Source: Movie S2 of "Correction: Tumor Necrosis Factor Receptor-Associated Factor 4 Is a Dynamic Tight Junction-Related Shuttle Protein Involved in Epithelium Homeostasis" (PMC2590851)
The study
The authors examine the protein TRAF4 in epithelial cells, asking where it is in the cell, how it behaves there, and what it does in epithelium.

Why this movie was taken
The available text has no legend. The movie appears to be live fluorescence imaging of cultured cells, with two neighbouring cells in contact. The signal is presumably fluorescently tagged TRAF4, but this is not stated. It is shown in a false-colour scale from black through red and orange to yellow-white, which appears to run from low to high intensity. It is one panel of 47 frames, 472 by 470 pixels, with no printed clock, scale bar or labels. The cell line, frame interval and pixel size are not known. A photobleaching protocol may have been used, but the available text does not say so, nor where any laser was aimed.

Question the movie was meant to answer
How is the labelled protein distributed in the cells, and does its signal in each part of each cell change or stay the same over time?

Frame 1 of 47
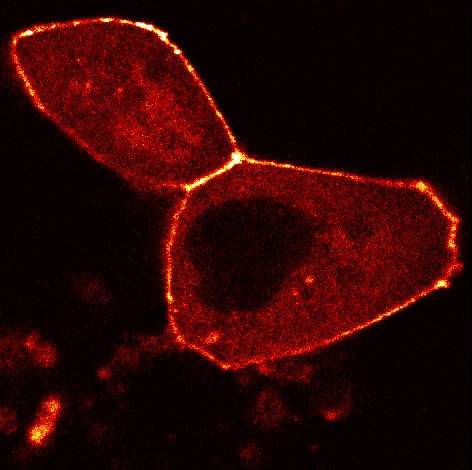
Two cultured cells share a short contact, and the labelled protein, presumably tagged TRAF4, is divided between their cortex and their cytoplasm. TRAF4 is a cytosolic adaptor with no membrane-spanning segment. Its TRAF domain forms trimers that bind phosphoinositides, and in other epithelial cells this lipid binding is needed for TRAF4 to reach the membrane and tight junctions (PMC3848981). Here the protein lines nearly the whole edge of both cells, including surfaces without a labelled neighbour, as expected if it binds a lipid found all over the plasma membrane. It is strongest along the contact and at its ends. The contact is roughly twice as bright as free cortex, which two apposed membranes alone could explain, so extra recruitment to the junction is possible but not proven.

The lower cell has a diffuse cytoplasmic pool, a few brighter puncta (perhaps vesicles or aggregates), and a large, sharply bounded dark region that is almost certainly its nucleus. The protein is scarce there at this moment, though earlier bleaching could give the same look. The upper cell shows no such void: its nucleus may contain protein, or may lie outside the focal plane.

The time series can test whether these pools are stable or exchange with each other. If molecules are bleached in one compartment, loss elsewhere would reveal traffic between them. One frame cannot show whether the cortical protein is held or turning over.

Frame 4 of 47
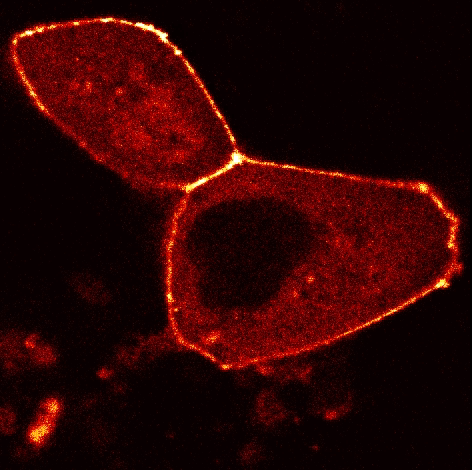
The labelled protein keeps the same distribution over these four frames. The junction and its ends remain strongest, the free cortex stays lined in both cells, and neither cytoplasm visibly gains or loses signal. No compartment dims abruptly, so there is no sign yet of a bleaching pulse. A steady pattern could mean that cortical molecules are firmly held, or that they exchange with the cytoplasm at balanced rates. Unperturbed images cannot separate the two.

The lower cell's nucleus stays dark without filling in, which fits ongoing exclusion somewhat better than recovery from an earlier bleach, although slow import would look the same over so short a stretch. Its lower flank on the side facing the nearby cortex becomes slightly more indented, probably from a small nuclear deformation or focal shift rather than protein entry. The puncta beside the nucleus barely move, so they are probably tethered or slow-moving structures rather than rapidly transported vesicles.

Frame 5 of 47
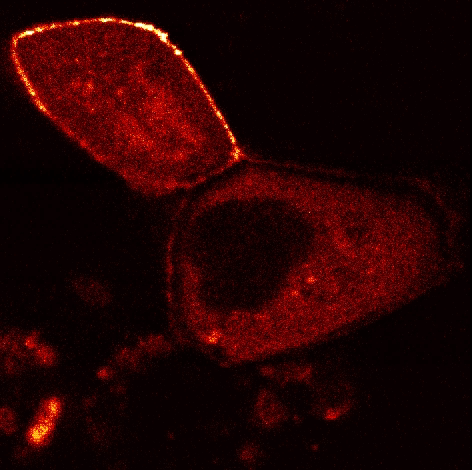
The lower cell has almost certainly just had its cortical protein photobleached, making frames 1–4 the baseline. In one step its whole outline and the shared contact lose nearly all their bright signal, while the puncta, much of the cytoplasm and the upper cell's free cortex stay bright. Such an abrupt, cell-wide loss confined to the edge, without matching cytoplasmic brightening, argues against the protein simply detaching. Because the two membranes at the contact are too close to target separately, the upper cell's side was probably bleached too. A faint line remains there, perhaps protein that escaped.

A dark rim now lies just inside much of the lower cell's cortex, so bleaching reached adjacent cytoplasm. Freely diffusing protein should refill such a narrow strip quickly, so either this image follows the pulse very closely or the cytoplasmic pool is slowed, perhaps in complexes. Return of cortical signal would now reveal exchange; the upper cell's free cortex serves as a reference.

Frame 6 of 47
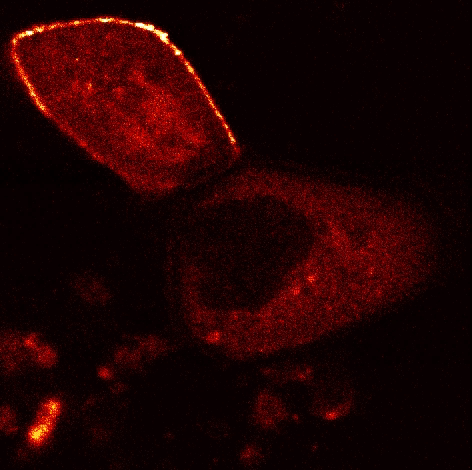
The lower cell's cytoplasmic protein is now being depleted too, probably because bleaching at its edge is continuing rather than ending with one pulse. The thin remnants of cortex and the bright junction end nearest the upper cell's long free side have nearly vanished, and the cytoplasm has dimmed well into the interior. The sharp dark rim has softened into a gradient, as expected if unbleached molecules diffuse outward while bleached ones mix inward. That weakens my earlier suggestion of a slowed cytoplasmic pool, although direct bleaching by light spreading above and below focus could add to the loss.

The puncta by the nucleus persist and fade less obviously, so their protein may exchange more slowly. The upper cell dims mainly beside the contact, while its distant cortex and cytoplasm hold their signal, which rules out general fading as the main cause. No cortical recovery is visible, but under repeated bleaching its absence does not show that binding is stable.

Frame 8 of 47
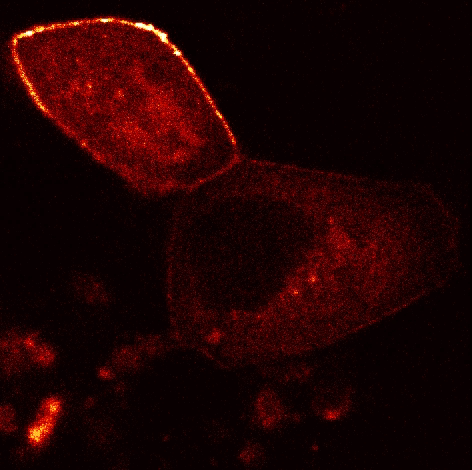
The labelled protein is now returning to the lower cell's cortex, so the cortical pool exchanges rather than being permanently fixed. Bleaching apparently continued through frame 7, as the edge stayed dark and the cytoplasm kept dimming, and then stopped. By frame 8 a thin cortical line has reappeared around most of the lower cell, including surfaces far from its neighbour. Such widespread return fits unbleached cytoplasmic molecules binding membrane sites better than protein spreading along the cortex from one end. Cytoplasmic signal now reaches the edge and is dimmer inside, as expected if remaining molecules mix and some are recruited. Supply from outside the focal plane, or fluorophores recovering from a reversible dark state, could contribute.

The contact looks brighter than the lower cell's free cortex, but both have regained about a sixth of their earlier brightness, so faster recovery at the junction is not shown. The upper cell's free cortex just beyond the junction survived the first pulse yet has dimmed step by step to about two thirds of its starting level. Its bound molecules are perhaps being swapped for bleached ones, although later bleaching may also have reached it. The perinuclear puncta persist against the dimmer cytoplasm, supporting slower exchange there, and the nucleus remains dark.

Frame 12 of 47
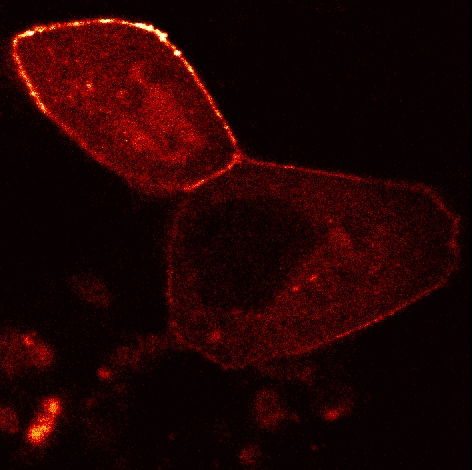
The lower cell keeps reloading its cortex with labelled protein. The cortical line strengthens steadily from frame 8 to 12 around the whole cell, including the far end that was barely outlined, while the deep interior dims and the cytoplasm just under the cortex fills in. This redistribution supports transfer from cytoplasm to membrane. However, the cortex gains more signal than the visible interior loses, and the cell's total in this focal plane rises by about a tenth. Unbleached protein above or below the plane must therefore help, or some fluorophores are recovering from a dark state, as GFP is known to do after bleaching (PMC4169462). Because the cortex still rises after the cytoplasm looks nearly uniform, binding, with bleached molecules leaving first, may pace recovery more than diffusion does.

The contact now stands well above the lower cell's free cortex, but it, like that cell's two long free sides, has regained just over a third of its earlier level. So far its lead reflects how much it held before, not faster exchange. The flank squeezed beside the nucleus and the far end lag, perhaps because less cytoplasm lies next to them. The upper cell's cortex beside the junction stays dimmed. The perinuclear puncta stay in place but fade somewhat, so slow exchange is possible; the nucleus stays dark.

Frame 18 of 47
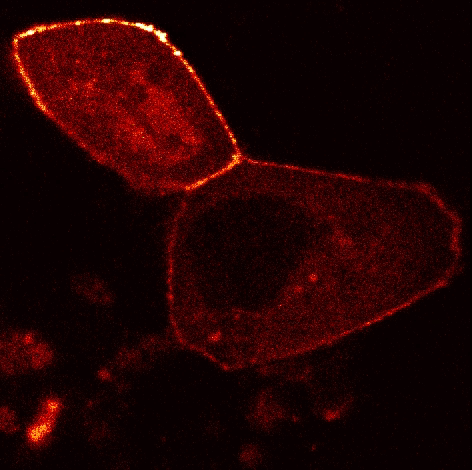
The lower cell is still moving surviving labelled protein from its cytoplasm onto its cortex, but gradually now. Its outline becomes a clearer, more continuous line, notably along the flank beside the nucleus and at the far end, while the interior dims slightly. This growing cortical share fits cytoplasmic molecules replacing bleached ones as sites free up, though imaging could add some bleaching to the interior loss.

The contact gains more and fills in along its full length, including the end that meets the upper cell's long free side. The upper cell keeps a full cytoplasm and strong distant cortex, so it remains the likely main supplier. No bright front creeps inward from one end, which favours binding from the cytoplasm, but lateral spread within the upper cell's cortex remains possible.

The perinuclear puncta flicker in and out without travelling, so their dimming could be partly focal rather than exchange. The lower nucleus still excludes most of the protein.

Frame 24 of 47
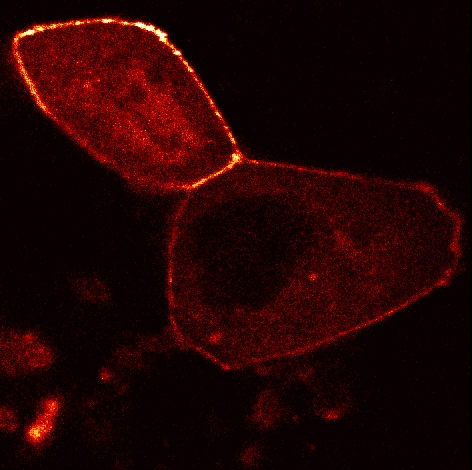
The lower cell's labelled protein is approaching a new, dimmer balance between cortex and cytoplasm. Its two long free sides have stopped gaining, while the flank beside the nucleus still rises by about a tenth, and the interior barely changes. A plateau far below baseline need not mean that the missing cortical protein is immobile: bleaching destroyed much of this cell's fluorescent supply, so even complete exchange could not restore the original signal. Bright and bleached molecules probably keep swapping at the membrane with little net change.

The contact still gains, by about a fifth along its whole length, reaching roughly two thirds of its pre-bleach brightness while the lower cell's free cortex stays near 40%. That divergence supports the upper cell as the contact's main supplier. The upper cell's free cortex beside the junction, dimmed earlier, is also brightening again, so its slow refilling is not confined to the junction. Its interior shows no loss, so the supply is large relative to the demand and imaging bleaching is small.

The lower nucleus stays dark; protein entry is not evident. The puncta still flicker in place.

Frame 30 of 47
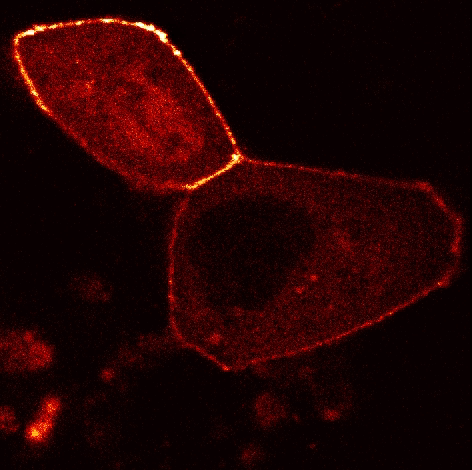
The lower cell stays near its dimmer balance, while the contact continues to gain labelled protein slowly. The lower cell's long free sides show no net rise and its cytoplasm barely changes, as expected if binding and release are nearly matched within a depleted fluorescent supply. Only the flank beside the nucleus still creeps up, by under a tenth, perhaps because the narrow strip of cytoplasm there delivers protein slowly. The contact becomes somewhat brighter and more continuous, reaching nearly three quarters of its pre-bleach level. With so little left to draw on in the lower cell, this further supports refilling from the upper cell. Slower exchange at the junction, more binding sites, or a locally bleached supply in the upper cell could explain why it rises for longer; the frames cannot separate these.

The upper cell's cytoplasm and distant cortex show no clear loss, so its contribution is small relative to its pool. The lower nucleus remains well outlined and dark, with no sign of slow import. A second perinuclear punctum comes and goes beside the persistent one, more consistent with movement through focus than with assembly.

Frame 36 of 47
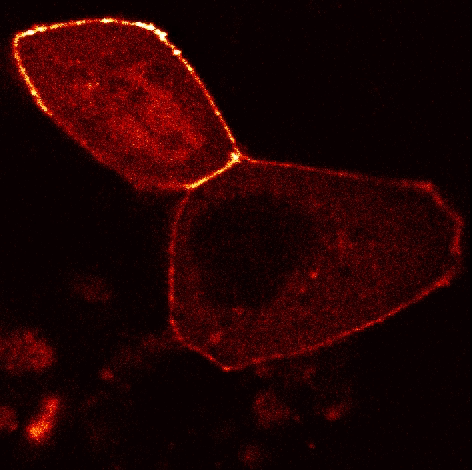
The labelled protein now looks close to steady state in both cells. The contact's slow gain has faded into frame-to-frame flicker over these six frames, and most of the lower cell's thin cortex and its dim cytoplasm hold their levels; only the flank beside the nucleus still edges upward. Bright and bleached molecules are probably still exchanging, but with little net transfer, so the images no longer reveal turnover directly.

The contact remains clearly brighter than the upper cell's adjoining free cortex, as it was before bleaching, and stands at nearly three quarters of its own starting level. The lower cell's free cortex is back to only about 40%. If the two membranes originally contributed equally, an upper side that has largely refilled plus a lower side as depleted as the rest of its cell would give about this total. The upper cell's free cortex beside the junction has also regained most of its loss. Both fit protein on the upper side being largely exchangeable, although the two membranes are unresolved and a retained fraction cannot be excluded.

The upper cell's mottled interior shifts slightly without clear loss, so imaging bleaching seems minor. The lower nucleus still excludes the protein, and the perinuclear puncta only flicker in place.

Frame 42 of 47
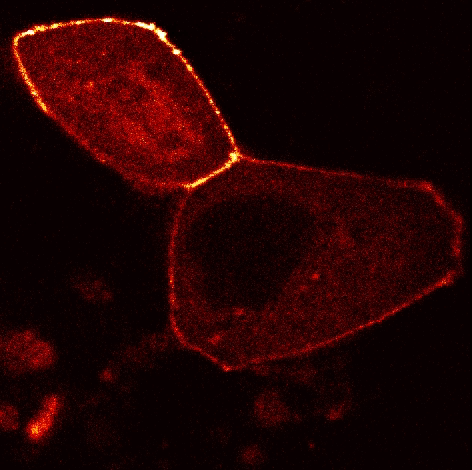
The labelled protein remains near steady state in both cells. Over these six frames the lower cell's thin cortex and both cytoplasms vary little more than they do between neighbouring frames, so any continuing exchange is balanced. The contact alone may still be creeping up, averaging about 5% above the preceding six frames. The upper cell's middle free cortex shows no such rise, so general brightening or better focus is an unlikely cause.

The long plateau also shows that the two cells keep separate supplies. The upper cell's cytoplasm stays about twice as bright as the lower cell's right across the contact, and no gradient of returning signal spreads into the lower cell. The upper cell therefore probably refills only its own side of the junction. New synthesis or fluorophore maturation in the lower cell is also too slow to show here. The lower nucleus still excludes the protein.

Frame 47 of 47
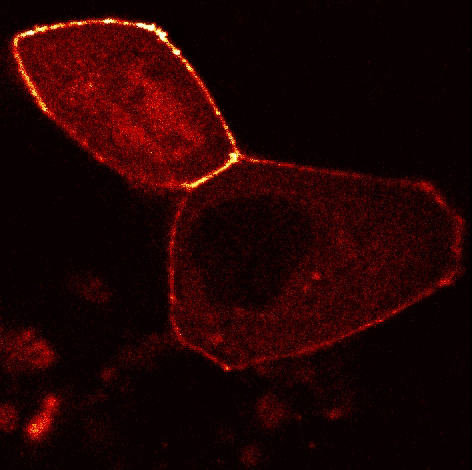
The labelled protein stays close to steady state to the end: over these five frames the lower cell's thin cortex and both cytoplasms change no more than their usual flicker, while the contact probably continues its slight upward creep. The upper cell's mottled interior rearranges slightly without net loss, and the lower nucleus remains dark.

Since bleaching, the lower cell has rebuilt its original pattern at a lower level, with the cortex again brighter than the cytoplasm. Its membrane sites therefore still capture protein. Interior signal has ended at about half its starting level and cortical signal at about 40%, so the cortex-to-cytoplasm ratio is back to roughly four fifths of its pre-bleach value. Once the depleted supply is allowed for, most of the cortical pool appears exchangeable; an immobile remainder is possible, but the display scale is uncalibrated and protein outside the focal plane is not counted. The contact ends brightest, at nearly 80% of its original level, probably refilled mostly from the upper cell, whose free cortex beside the junction has recovered almost completely. Whether junctional protein is held more tightly than free cortical protein remains unresolved.

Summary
The labelled protein, presumably TRAF4, is shared between a cytoplasmic pool and sites at the cell cortex. In frames 1–4 it lines both cells steadily, is strongest at their contact, and is largely excluded from the lower nucleus. At frame 5 the lower cell's cortex and the contact abruptly lose signal, almost certainly through photobleaching. The cytoplasm then dims through about frame 7, while the upper cell's distant cortex and interior stay bright; its cortex just beyond the junction dims gradually and later recovers. From frame 8 signal returns around the lower cell's whole outline as its deep interior fades, so surviving cytoplasmic molecules, some probably from outside the focal plane, replace bleached ones at the membrane. The long free sides level off by about frame 18, and the flank beside the nucleus by about frame 36, all much dimmer than before. The contact gains most up to about frame 30 and creeps up to nearly 80% of its original brightness, probably because the upper cell refills its own side from a fuller supply. The lower cytoplasm never refills from its neighbour.

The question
The movie answers this in large part. Distribution is clear in frames 1–4: cortex and contact strongest, cytoplasm weaker, lower nucleus dark. The changes are also clear: the lower cortex and contact are lost at frame 5, the lower cytoplasm is depleted by frames 6–7, cortical signal returns from frame 8, and the contact rises for longer. The upper cell's cytoplasm stays nearly constant. The lower cell's cortex-to-cytoplasm ratio returns to roughly four fifths of its starting value, so most cortical protein appears exchangeable. This agrees with a later report that TRAF4 resides only briefly at the membrane of mammary epithelial cells (PMC3848981). Unanswered are the rate in real time, because the frame interval is unknown; the exact immobile fraction, because the display scale is uncalibrated and protein outside the focal plane is unseen; and each cell's share of the contact. The protein's identity and the bleaching protocol remain inferred.

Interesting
1. The protein lines free cortex as well as the contact, so its binding does not need a labelled neighbour. Binding of the TRAF domain to plasma-membrane phosphoinositides (PMC3848981) could explain this; overexpression might also spread it beyond its normal sites. I am confident of the pattern, not the cause. Test with a lipid-binding mutant and with an endogenously tagged gene alongside junction markers.

2. The contact and the lower cell's long free sides recover the same fraction of their starting signal up to about frame 12, just over a third; only then does the contact pull ahead. The upper cell's free cortex beside the junction also refills slowly, so slow recovery is not special to the junction. A fuller supply from the upper cell is likely; more sites or slower exchange at the junction are possible. Confidence is moderate. Test by bleaching small, equal patches of contact and free cortex, and by pairing labelled with unlabelled cells to isolate one side.

3. Puncta beside the lower nucleus outlast the cortical bleach, stay nearly in place and fade slowly. They could be vesicles or aggregates that exchange slowly, but focus drift and imaging loss could contribute, so confidence is low. Test by bleaching single puncta in z-stacks with endosome and aggregate markers.

